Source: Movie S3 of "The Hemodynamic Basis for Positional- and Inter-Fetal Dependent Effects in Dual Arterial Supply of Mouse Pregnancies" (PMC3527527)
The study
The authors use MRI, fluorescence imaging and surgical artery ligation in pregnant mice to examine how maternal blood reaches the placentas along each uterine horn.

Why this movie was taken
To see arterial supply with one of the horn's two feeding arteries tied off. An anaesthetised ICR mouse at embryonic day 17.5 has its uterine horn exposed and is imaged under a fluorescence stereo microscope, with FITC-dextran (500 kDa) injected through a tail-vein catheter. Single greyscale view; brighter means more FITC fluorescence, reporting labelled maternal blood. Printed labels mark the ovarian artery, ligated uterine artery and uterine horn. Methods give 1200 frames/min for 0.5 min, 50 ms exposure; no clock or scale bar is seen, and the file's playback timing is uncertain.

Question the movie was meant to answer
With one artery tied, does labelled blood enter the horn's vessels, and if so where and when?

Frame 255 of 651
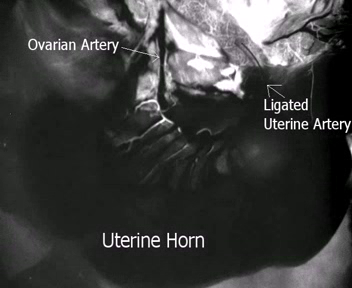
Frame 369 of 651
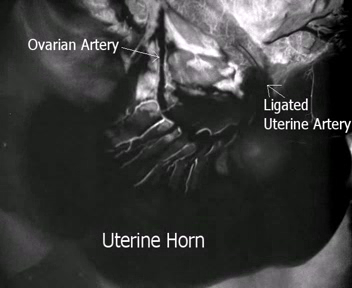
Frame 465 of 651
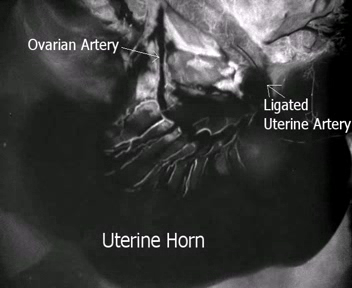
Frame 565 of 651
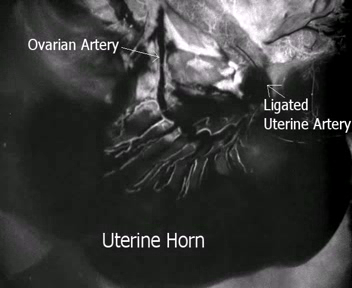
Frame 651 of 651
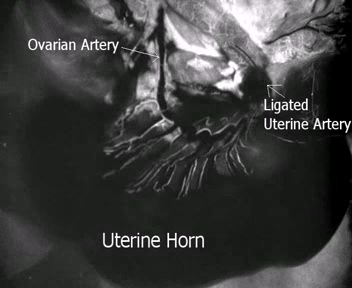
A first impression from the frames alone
An isolated vessel segment at the tie lights before the neighbouring arcade and may feed the last radial branches. A short oblique vessel segment below the ligature is visible by about frames 353-391, while the lit arcade still ends short of it. The new radial lines near the tie appear afterwards (about frames 409-465), close to this segment. Those branches are the main evidence for ovarian blood crossing the whole lit row, so a local inlet at the tie would shorten the territory actually shown to be ovarian-fed. It could be a leak past the tie, a mesenteric collateral, or an arcade loop that dives and resurfaces. Which one applies is inference.

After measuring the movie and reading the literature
Early vessel by the tie: source unresolved
In one mouse with one artery tied, a short vessel by the knot shows dye before the dim gap beside it, but file compression could produce that order, and nothing seen shows that this vessel feeds the branches that light later.

If a vessel beside a tied uterine artery fills on its own, some horn thought to live on ovarian blood may have another supply. One movie, from one mouse, bears on this. The decisive tests, clamping the ovarian artery as well or labelling each inlet, cannot be run from it.

The vessel is real. It lies just below the tie and shows from about frame 335. It passes 25% of maximum at 359, the dim link beside it at 409, in that order in 98-100% of resamples at each level. But when I dimmed the segment's own signal to half and ran it through simulated compression, its 25% time slid to 415-433 at 3 of 4 settings. The link is about that dim and ends on a compression-block edge. The order is in the file; whether it is in the animal is open. The segment does not lead the lit arcade at onset (335 against 287), yet it overtakes it by half-maximum (421 against 471), which counts for a separate input.

Feeding of the late branches is not shown. A neighbouring oblique vessel lights before the segment in 200 of 200 resamples at all levels, and 1 of 4 late radials can be followed to it. The other 3 were not traced. All 4 light after both candidates at 25% and 50%, so order alone cannot choose. The segment's visible continuation lights after all 4 radials at 25% and 50%, but it is too faint to trust at 10%, and compression could explain the gap for 3. The oblique vessel also lights middle-first, with its arcade-side end late (388 against 335), so its own source is unseen.

Pieces lighting apart from lit vessels occur in 3 of 3 movies: 33 of 46, 124 of 196 and 43 of 86 at 5 px, falling to 18, 64 and 21 at 10 px. So such islands are not special to a tie, but most do not visibly rejoin.

A better-exposed piece of the ovarian-fed tree is my best reading, at 55%. A collateral (20%), leak (10%) or vein (10%) remain. A thin line right of the tie suggests another route, with 3 of 4 pieces in right-to-left order and 1 out of order.

The source paper's figures on ligation do not show the segment. Rat work already names rerouting around a uterine tie. What remains is a timing detail in one animal.

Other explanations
(1) Collateral from mesentery, cervix or adjacent tissue: about 20%. For: steep rise and later fall of the segment; dye does appear right of the tie. In a thin line there, 3 of 4 visible pieces light right to left (25%: (336,136) 293, (302,142) 357, (289,140) 409), but the 4th, (318-321,140), is out of order at 381-387, so direction is suggested, not shown. Against: no visible join to the segment; the line nearest the tie lights only at about 557-571, where it is nearly at noise.

(2) Leak past the tie: about 10%. Against: the patch nearest the tie has 25% at 443, after the segment at 359. This is weak, because the patch is half as bright and compression could delay it by most of that. For: within the segment the upper, tie-side part reaches 50% first (395 against 421), although its 10% and 25% times are slightly later (343, 365 against 335, 359).

(3) Vein or late return: about 10%. One colour, no flow marker; not testable here.

(4) The segment is itself an artefact: <2% (contrast far above noise, smooth rise). The segment-before-gap order as a compression effect: possible at 3 of 4 steps tried at half contrast.

Remainder about 5%: other.

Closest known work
Nearest, opened: PMC8409555. Rat uterine artery and vein tied at the cervical end on day 10; absent remodelling was interpreted as incomplete ligation from blood rerouted through arcuate arteries, evident by day 20. Same: bypass of a uterine tie. Differs: rat, days not seconds, no dye timing. What is left as new is only a single-animal timing detail.

PMC4105874, opened. Mouse; states that tying near the cervical end completely blocks iliac inflow, leaving only the ovarian arteries. Same: the assumption at issue. Differs: no dye imaging of the tie in the passages read.

PMC3527527, source, opened: same experiment, segment not mentioned in the passages read.

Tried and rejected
Absolute thresholds alone (favour bright vessels), replaced by fractions of maximum with resampling. Withdrawn after checking: that the oblique vessel fills from the arcade side toward the tie (its lower-left end is late); that middle-first appearance of the segment shows a buried vessel (the middle is also brightest); that islands are the usual pattern (setting-dependent); that the right-hand line fills strictly leftward (1 of 4 pieces out of order); that the continuation's lateness excludes feeding of all late radials (too faint). Positive control: ordered delay along the ovarian arcade from (197,133) at 133 to (238,121) at 317, and down the vertical vessel. Simulated compression did not shift times monotonically with step, so it shows a possible bias, not its size.

